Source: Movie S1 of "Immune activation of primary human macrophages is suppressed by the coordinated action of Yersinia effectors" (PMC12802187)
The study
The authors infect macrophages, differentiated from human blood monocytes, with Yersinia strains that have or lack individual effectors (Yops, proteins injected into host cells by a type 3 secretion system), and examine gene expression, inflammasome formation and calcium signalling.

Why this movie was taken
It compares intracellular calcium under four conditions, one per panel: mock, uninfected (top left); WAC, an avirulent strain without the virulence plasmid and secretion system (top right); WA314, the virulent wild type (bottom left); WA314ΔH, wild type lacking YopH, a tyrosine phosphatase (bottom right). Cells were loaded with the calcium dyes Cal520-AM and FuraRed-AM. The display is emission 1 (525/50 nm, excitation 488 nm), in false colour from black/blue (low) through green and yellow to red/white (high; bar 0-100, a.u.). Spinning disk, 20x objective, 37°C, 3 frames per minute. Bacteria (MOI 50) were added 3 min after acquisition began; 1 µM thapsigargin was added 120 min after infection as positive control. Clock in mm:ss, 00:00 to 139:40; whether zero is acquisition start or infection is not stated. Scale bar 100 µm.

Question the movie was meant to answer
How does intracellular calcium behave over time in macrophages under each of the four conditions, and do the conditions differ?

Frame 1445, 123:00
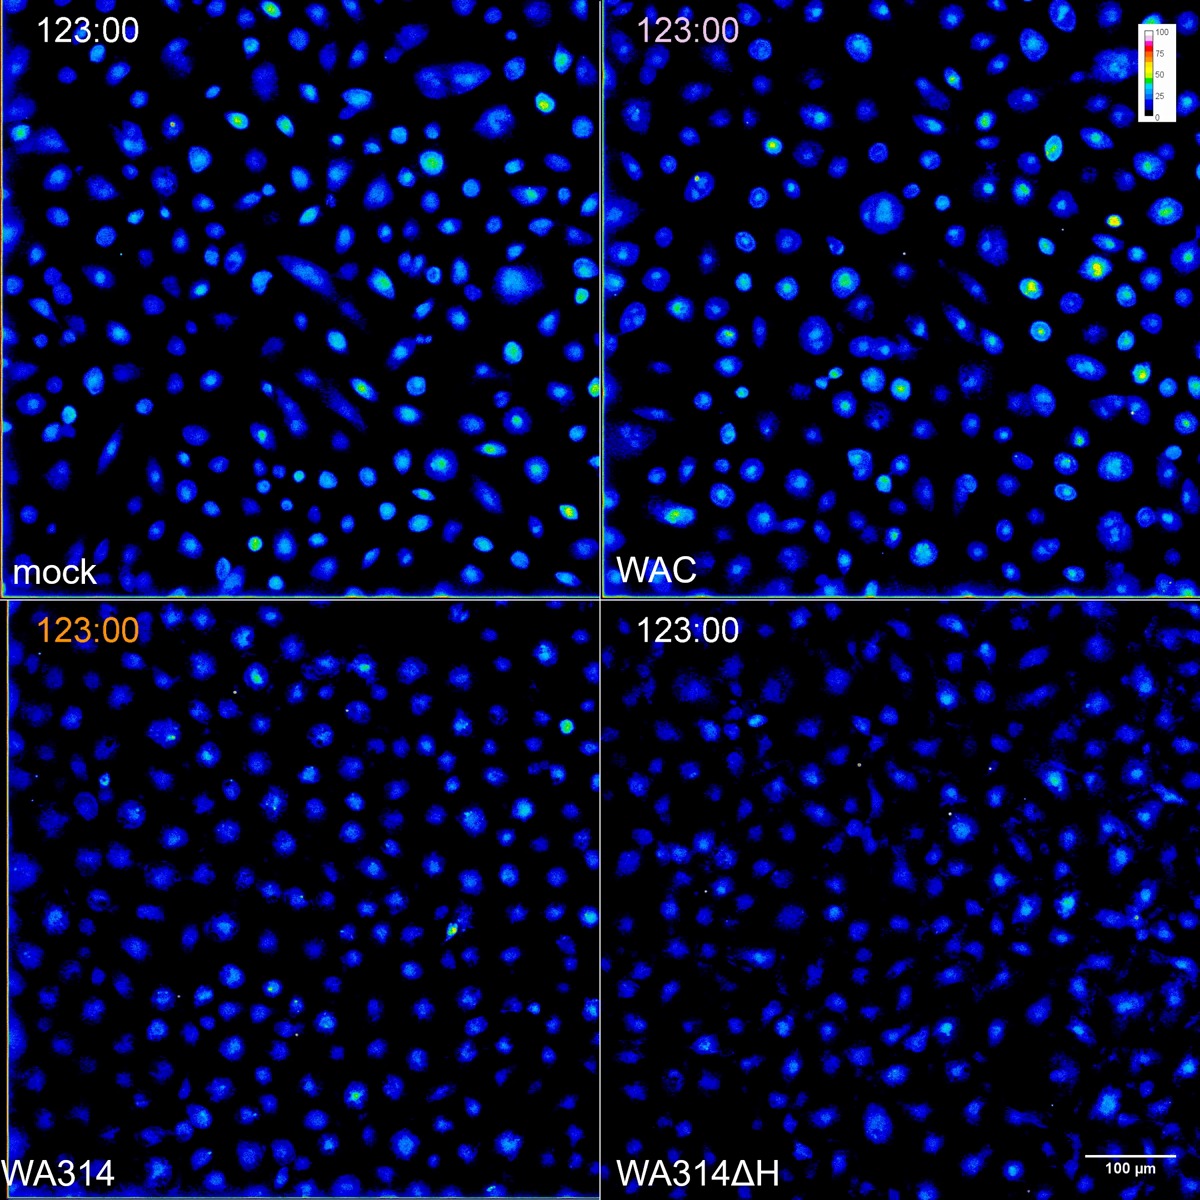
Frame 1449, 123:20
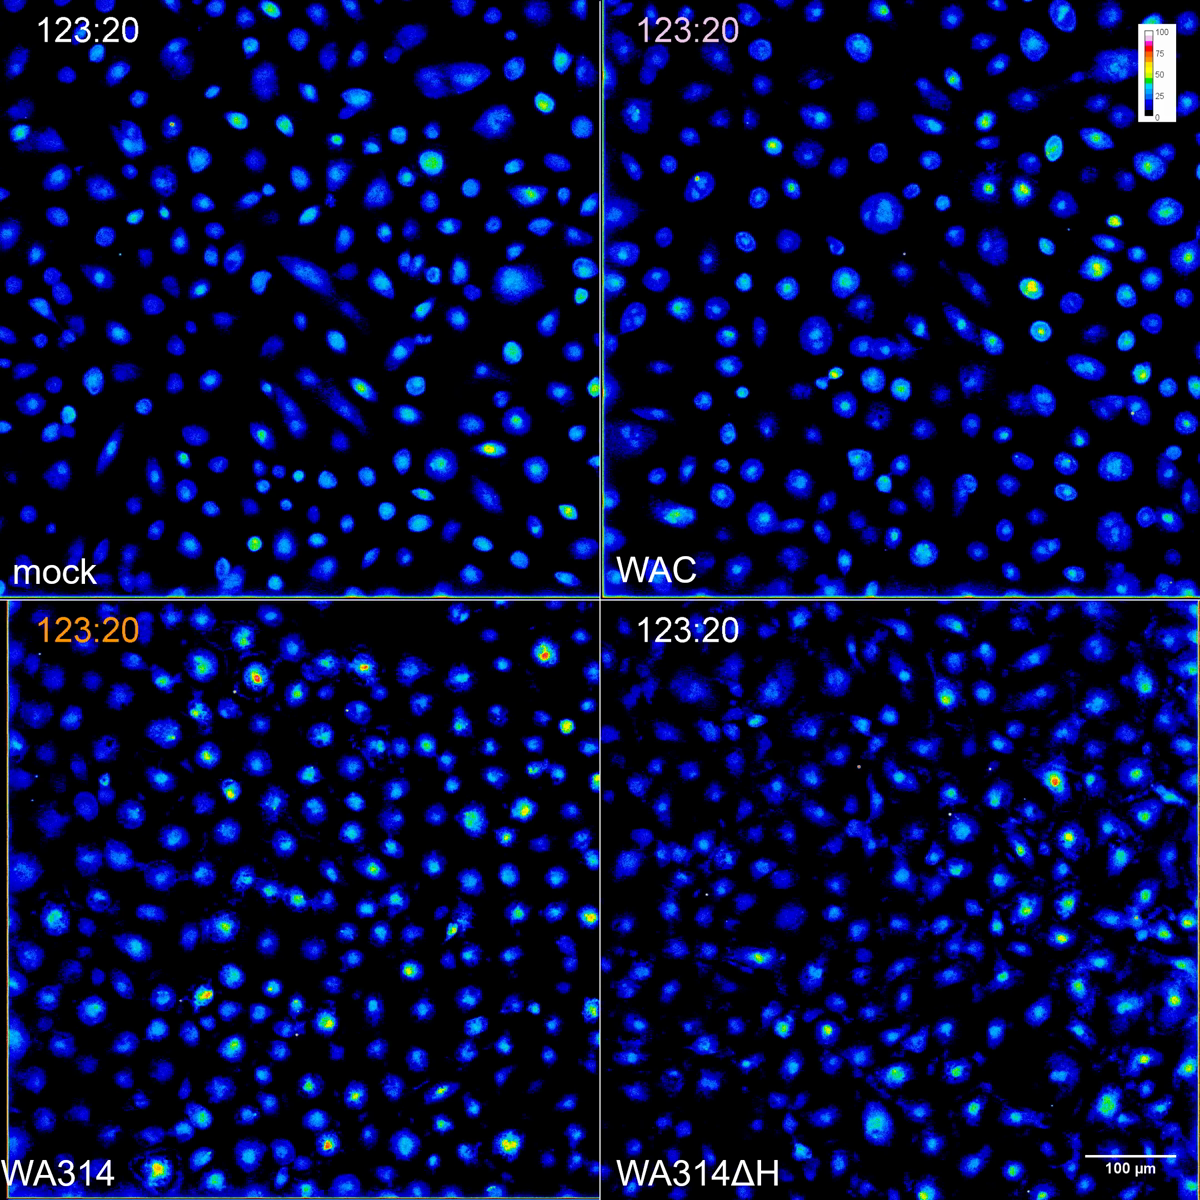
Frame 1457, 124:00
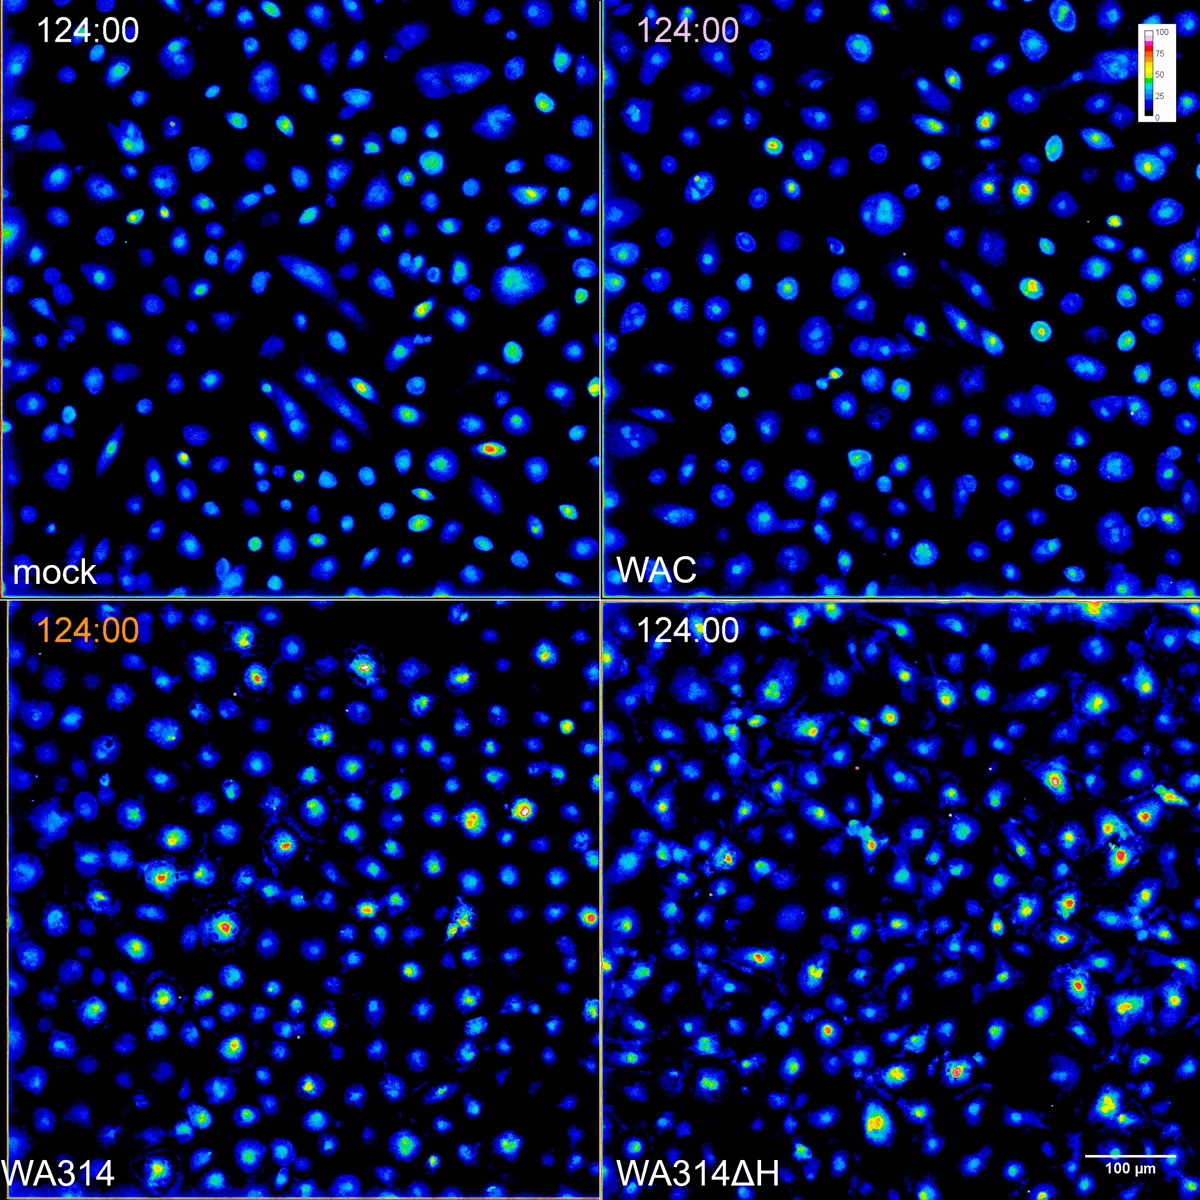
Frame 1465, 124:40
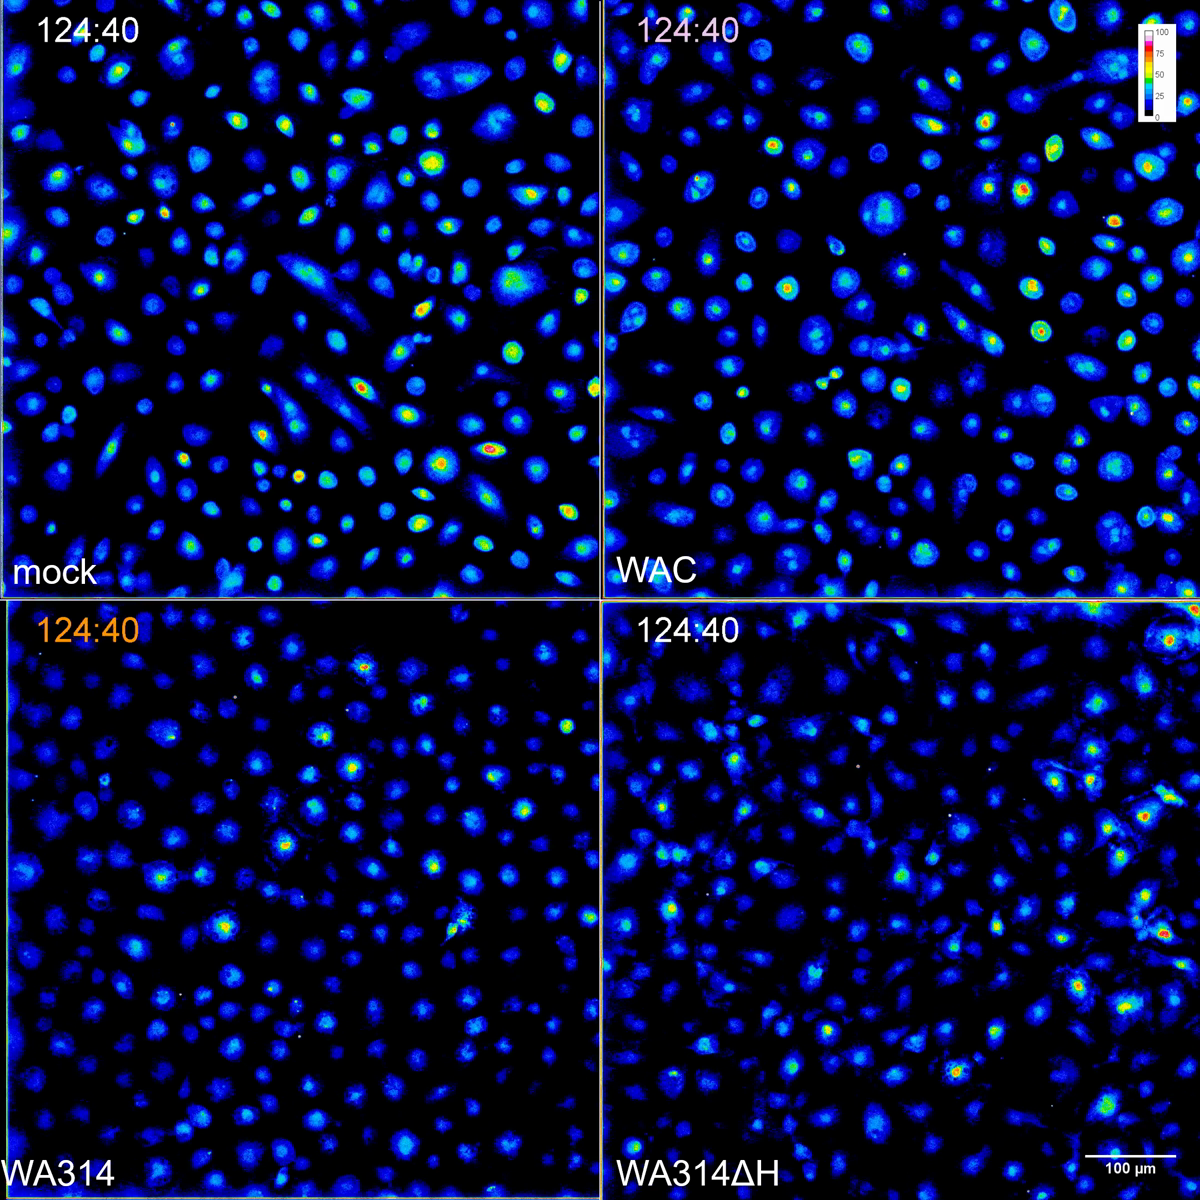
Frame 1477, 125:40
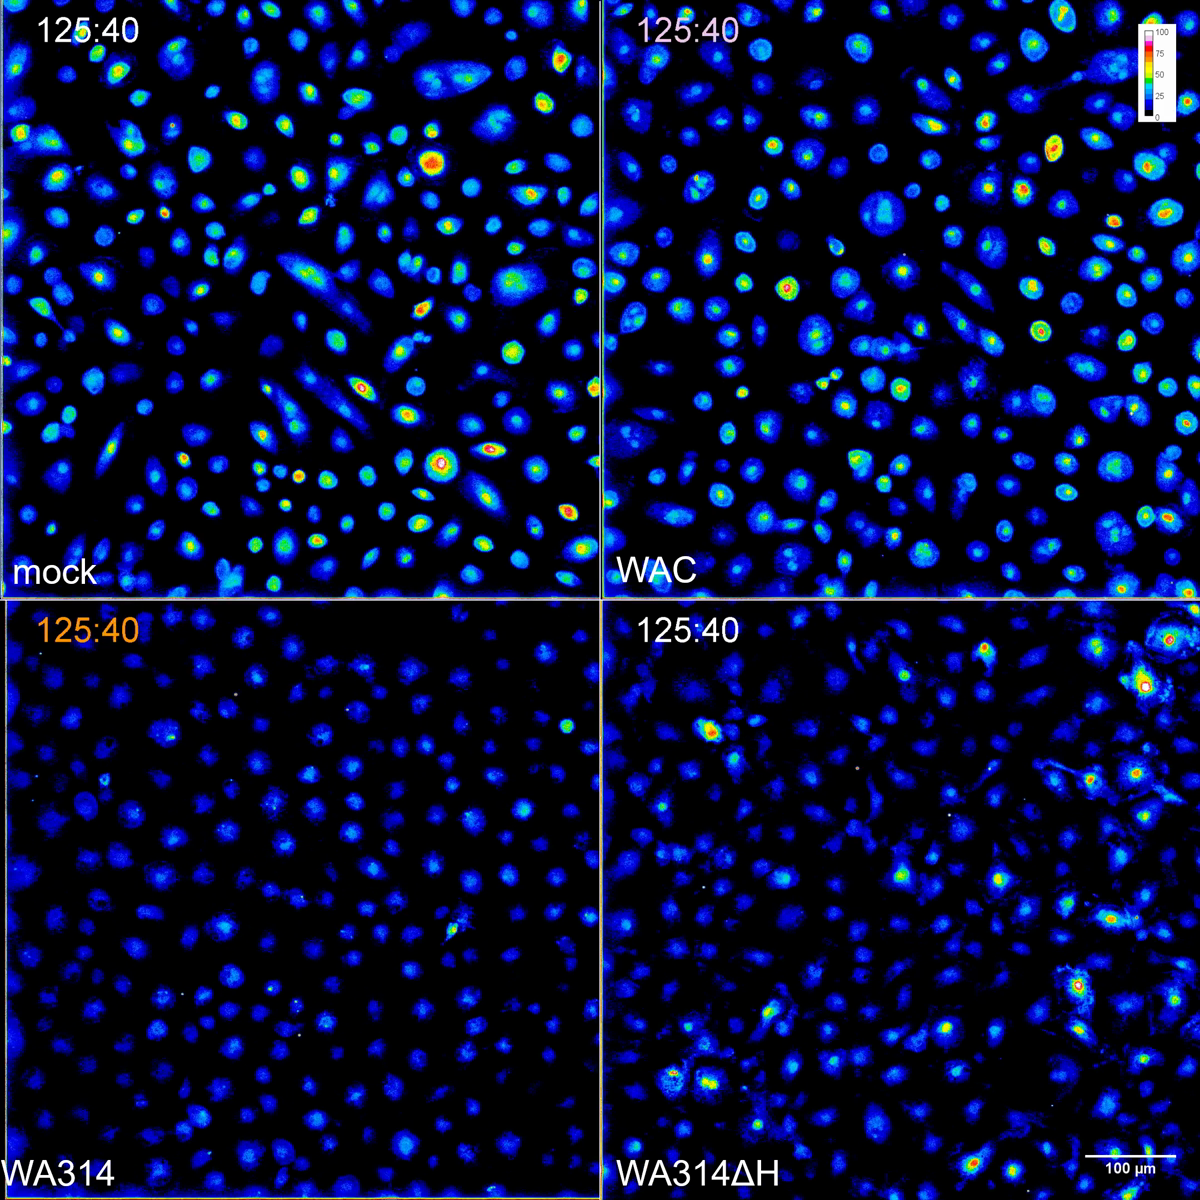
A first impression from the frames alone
Yop-injected macrophages turn the thapsigargin plateau into a peak, a fall and single-cell pulsing, whether or not YopH is present. Seen: mock and WAC cells step up, climb again to about 126:00 and hold a slowly easing plateau with almost the same cells bright. WA314 and WA314ΔH cells peak by 123:20-124:00, largely fall by 125:20, rise again and then pulse out of step to 139:40, repeating roughly every two minutes. WA314 pulses at least as often as ΔH late on. Known: SERCA block normally empties the ER and gives sustained store-operated entry, so repeated pulses are unexpected. Inference: Yops other than YopH, or the secretion pore or plasmid, make calcium entry intermittent (for example through cytoskeletal loss, altered membrane potential or STIM-Orai coupling), or the drug acts incompletely in these cells. The background presents thapsigargin only as a positive control and does not predict this difference.

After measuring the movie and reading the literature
Virulent Yersinia turns sustained calcium rise into pulses
In one recording, after a calcium-pump blocker, macrophages that were uninfected or given plasmid-free Yersinia stayed high in calcium, while nearly all cells given virulent Yersinia, with or without YopH, peaked and fell and over half of them then pulsed; the paper plots this difference but does not discuss it, and the cause is untested.

What cannot be said comes first. This is one field per condition, with one drug dose, no vehicle and no calcium-free control. The difference between wells is seen; its cause is not tested.

Thapsigargin blocks the pump that refills the internal calcium store. Normally the emptied store opens membrane channels and calcium stays high. Mock macrophages and those given plasmid-free WAC do this: a step at 123:00, a climb to about 126:00 and a slow decline, with 59% and 45% of the peak left at 139 min.

With either virulent strain, calcium peaks at 123:40-124:00 and then falls below a third of the cell's maximum in 182 of 191 WA314 and 167 of 174 ΔH cells, against 13 of 188 mock and 18 of 143 WAC cells. The mean then rises again. After 129:00, 100 of 191 WA314 and 126 of 174 ΔH cells pulse at least once, against 8 of 188 and 11 of 143; a minority, 64 and 81, pulse at least twice. Intervals centre on 100-120 s and cells are out of step. Absolute thresholds keep the ordering. Drift and saturation do not explain it. Only 8% of WA314 cells pulsed before the drug, so their pulses are new; in ΔH, where 60% already pulsed, some could be continuation. ΔH pulses somewhat more than WA314, contrary to the first reader.

The fall tracks the virulence plasmid, not YopH. I infer that another Yop or the secretion pore makes entry weak and intermittent. The chief rival is incomplete pump block. The virulent wells did rise about 20 s later, and WA314 cells with smaller first peaks pulsed slightly more (rho -0.18). But that link is not significant in ΔH, and late-rising WA314 cells pulsed less. The actin idea gets no clear support: in prostate cells actin loss slightly lowered or partly restored entry, depending on state.

The paper uses the drug as a positive control and says no other effector affects the fluctuations. Fig 7A shows step-and-climb against narrow peaks; Fig S5A shows smooth humps against jagged spikes. These support the signal being real calcium but may be the same recording, so they are not replication.

The nearest case I opened is Chlamydia lowering this entry in HeLa cells. What remains is Yersinia, human macrophages, YopH independence and pulsing. My searches found no such report. Post-drug traces of the single-Yop mutants would be the first test.

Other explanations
1. Incomplete pump block in the virulent wells (about 25%): less effective drug leaves stores partly working.
   - For: WA314 and ΔH rise mostly one frame (20 s) or more later than mock and WAC (half-rise in the first frame in 29 of 191 and 15 of 174, against 133 of 188 and 104 of 143). In WA314, cells with smaller first peaks pulse slightly more (rho -0.18, p=0.015).
   - Against: that correlation is not significant in ΔH (-0.09, p=0.24). Late-rising WA314 cells pulse less, not more (rho -0.23, p=0.001). First peaks are as high as in controls. No spatial trend in second-rise time in WA314 or ΔH. Needed test, a higher dose, cannot be run.

2. First peak is a response to liquid addition (mechanical, ATP), with the drug acting only at the second rise (about 10%).
   - For: the WA314 second rise is fairly uniform at 280 s (IQR 240-300).
   - Against: the addition at 03:00 gave only a small step, but cells were uninfected then. No vehicle control.

3. Translocon-caused leak or early injury (about 10%).
   - Against: calcium returns near baseline and cells fire for 12 more min. Altered membrane potential without death overlaps with the main explanation.

4. Imaging artefact (under 5%): drift, saturation (about 1% of cell pixels or fewer near white) and repeated frames excluded. Values below the first colour step are clipped, so troughs are approximate. The paper's calibrated and ratio traces show the same split.

5. Continuation of pre-drug spiking: excluded for WA314 (8% of cells before the drug), not for ΔH (60% before).

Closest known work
Nearest opened: PMC9741641 (passages read), Chlamydia trachomatis lowers store-operated entry after thapsigargin in HeLa cells. Same: a bacterium weakens calcium entry under pump block. Left as new: extracellular Yersinia with a plasmid-borne system, human macrophages, independence from YopH, and asynchronous pulsing.
- PMC12802187 (source, opened): same data in Fig 7A/S5A, no statement.
- PMC4094426 (opened at passages): helminth ligands abolish thapsigargin-evoked entry in macrophages; suppression, not pulsing.
- PMC3458093 (opened at passages): actin state alters thapsigargin-evoked entry; cytochalasin D lowered it slightly in control prostate cells (1556 to 1345 nM) and partly restored it in differentiated ones, so actin loss does not act in one direction.
- PMC7241846 (opened at passages): YopH blocks integrin-mediated but not GPCR-mediated calcium release in neutrophils; no thapsigargin passage found.
- PMC4653679 (opened at passages): in mesothelial cells calcium entry plays the pivotal part in serum-evoked oscillations; no infection, and no pulsing under thapsigargin in the passages read.
- From memory, unchecked: thapsigargin-evoked oscillations in T cells and parotid cells. If right, pulsing under this drug is itself not new.
Ten searches found no report of Yersinia altering the thapsigargin response; they cover open titles and abstracts only.

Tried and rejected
- Drift, repeated frames and saturation as causes: rejected.
- A drug front crossing the field: no significant spatial trend in WA314 or ΔH.
- Synchronised handling or illumination pulses: rejected.
- Relative threshold hiding pulses in bright controls: rejected, absolute thresholds keep the ordering, though at the loosest one 33 of 188 mock and 23 of 143 WAC cells count as pulsing.
- Late or weak drug action predicting pulses cell by cell: weak and mixed.
- Control pulses include box-shaped jumps, probably mobile bright objects (a check plot; visual impression).

